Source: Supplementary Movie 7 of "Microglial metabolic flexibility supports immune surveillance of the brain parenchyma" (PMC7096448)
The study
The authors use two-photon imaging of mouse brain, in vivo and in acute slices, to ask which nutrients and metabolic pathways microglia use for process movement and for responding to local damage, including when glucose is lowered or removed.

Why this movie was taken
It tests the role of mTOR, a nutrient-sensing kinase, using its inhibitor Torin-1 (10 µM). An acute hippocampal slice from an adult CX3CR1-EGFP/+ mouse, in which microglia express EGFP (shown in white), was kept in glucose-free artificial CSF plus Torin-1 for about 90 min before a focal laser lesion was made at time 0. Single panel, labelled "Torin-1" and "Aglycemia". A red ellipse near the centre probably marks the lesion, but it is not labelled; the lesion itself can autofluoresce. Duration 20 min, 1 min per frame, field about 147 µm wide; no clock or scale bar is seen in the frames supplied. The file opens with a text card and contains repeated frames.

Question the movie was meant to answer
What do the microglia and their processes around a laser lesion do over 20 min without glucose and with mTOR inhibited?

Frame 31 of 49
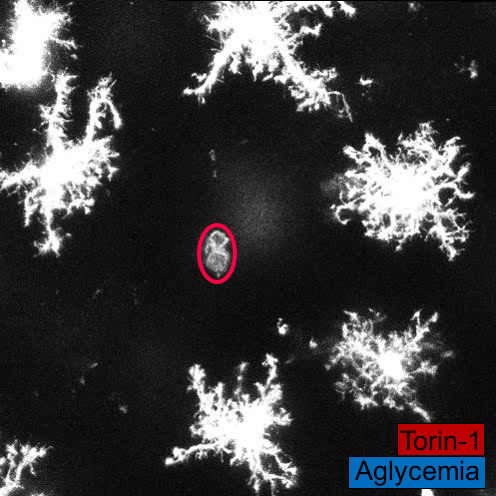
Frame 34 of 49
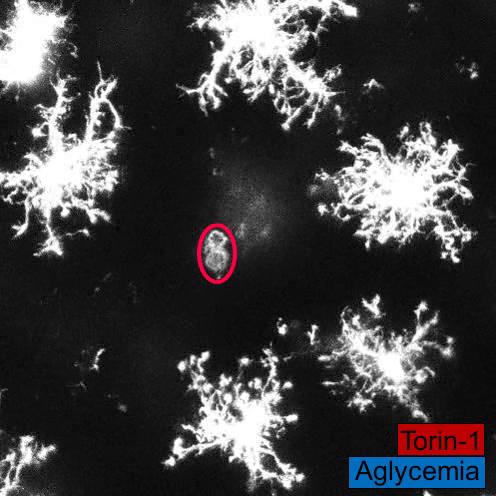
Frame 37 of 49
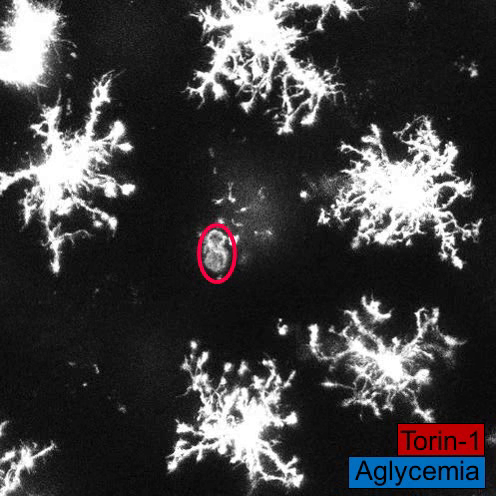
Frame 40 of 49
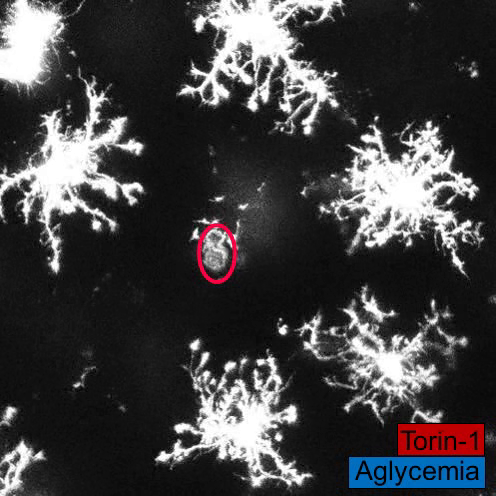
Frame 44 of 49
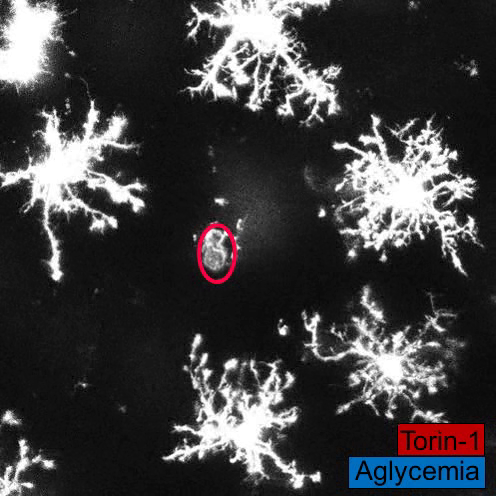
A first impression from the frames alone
The first tips appear around the off-lesion haze rather than around the marked lesion, suggesting an out-of-plane responder or an off-centre attractant source. Frames: about ten bulbs appear by frames 35–36 in a loose ring overlapping a diffuse haze to one side of the lesion. They become twigs, and only later (39–43) do twigs border the lesion's upper flanks. The haze is present from frame 31 and roughly constant, and no in-plane arbor connects to the tips. Inference: a microglia above or below the plane may be answering within minutes, or the real damage or purine source may lie partly off the ellipse. If so, the in-plane view underestimates the response under Torin-1. Haze near the middle of the field could instead be stray light or background.

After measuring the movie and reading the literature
A hidden microglial cell may touch the wound
In one brain-slice movie without glucose and with mTOR blocked, the only microglial tips that reach the laser wound appear over a blurred glow beside it, most likely a microglial cell just outside the imaged depth, and are gone from view about ten minutes later.

No depth data exist for this movie, and none of the tips can be traced to a cell body, so what follows about their owner is inference from one event in one movie.

What is seen: in a slice without glucose and with mTOR inhibited, the visible microglia stay more than 20 µm from the lesion centre. Yet free tips reach the lesion. They are absent in the first three frames, appear at frame 34, peak at 36 and 41 and are nearly gone by 47. The pattern holds at four detection thresholds, and none of five other dark windows shows it. In the first three tip frames, 93-100% of tip area lies in the quadrant facing a dim haze. At frame 35 the bearings agree within a degree and no rotation of the tips about the lesion puts them nearer the haze; in later frames this is no longer extreme. By frames 40-42 about 60% of tip area lies close to the lesion edge, but linked tips show no net inward step (57 links).

What the haze probably is: it is present from the first frame and fixed. Weaker ones lie elsewhere in the field, and the EGCG movie has them before any lesion. In the normal-glucose movie one such haze turns into a microglial soma and back. A microglial cell just beyond the imaged depth is therefore the best reading, about 75%. An off-centre purine source is not needed, but was not measured.

What speaks against: tip area rises and falls with the haze, overall saturation and lesion brightness. At matched haze and punctum brightness tips are absent before and present later, so onset is not drift alone. Their disappearance coincides with general dimming, so withdrawal is not shown.

The paper's stacks were 30 µm deep and projected, so 'out of plane' should read 'outside the slab'. Figure 9i shows the same haze and tips without comment; 9l plots a small transient rise and 9k reports some cells reaching the lesion. Supplementary Figure 8 and Figure 7 do not address it. The paper's conclusion of a strongly reduced response is not challenged, and how far it is underestimated cannot be told. The closest paper opened already describes an early wave from processes near the injury. What remains is a single, probably geometric, case that the authors' raw z-stacks could settle.

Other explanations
(1) Depth drift exposing existing processes: about 12%. For: the co-variation above. Against: matched-focus frames differ, 0 of 5 control windows follow, narrow fixed punctum rho 0.31, p=0.19. It remains a likely contributor to the disappearance. (2) Visible neighbours reaching in through unseen depth: about 8%. For: 30 µm projected stacks may still miss shafts; right and upper components do approach (32.9 to 23.3 and 38.1 to 21.7 µm; the upper value at late frames may be a merged component). Against: no connecting shaft, over 20 µm gap. (3) Damage or purine source centred at the haze: about 5%. For: first tips there. Against: hazes occur without lesions, haze centre is fixed while tip area moves to the lesion flanks. No purine signal was measured, so it is not excluded. (4) Stray light or lesion glow: haze itself is offset about 17 µm; no unlesioned frame of this field exists to exclude it fully.

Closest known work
Nearest: PMC7769883 (opened by passages). Same: laser ablation, slices and in vivo; an initial wave comes from processes proximal to the injury (within about 45 µm), and wortmannin reduces directed motility in slices. Differs: no glucose removal or Torin-1, and no responder from outside the stack in the passages read. Left as new: only this single case, a probable out-of-slab cell whose tips reach the lesion under aglycemia plus Torin-1. PMC4634193 (opened): CA1 slices, laser lesion, 11-25 µm stacks; for soma size it used only cells fully inside the stack and handled other-plane contamination, so the imaging limit is familiar. PMC7798195 (opened): slice-culture lesion placed between 3-4 microglia, surrounded within minutes. PMC6513965 and PMC4424843 (opened): in vivo lesion responses, no match in passages read.

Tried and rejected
Individual inward migration: not found (57 links, p=0.8); weak negative because tips turn over between 1-min frames. Pure refocusing: contributes, does not explain onset. The first punctum window gave rho 0.71 with tips, probably contaminated by nearby tips; the narrower one gave 0.31, p=0.19. Gaussian fits of the lower-left haze and of one Movie 6 frame were poor and not used. The soma emerging beside the lesion in Movie 4 (frames 49-51) drops abruptly at 52, so it looks like a depth jump and is not counted as a second responder. A check returned no output and was rerun as a check. Earlier statement that neighbour somata lie 36-75 µm away was wrong; component centroids are 52-63 µm.

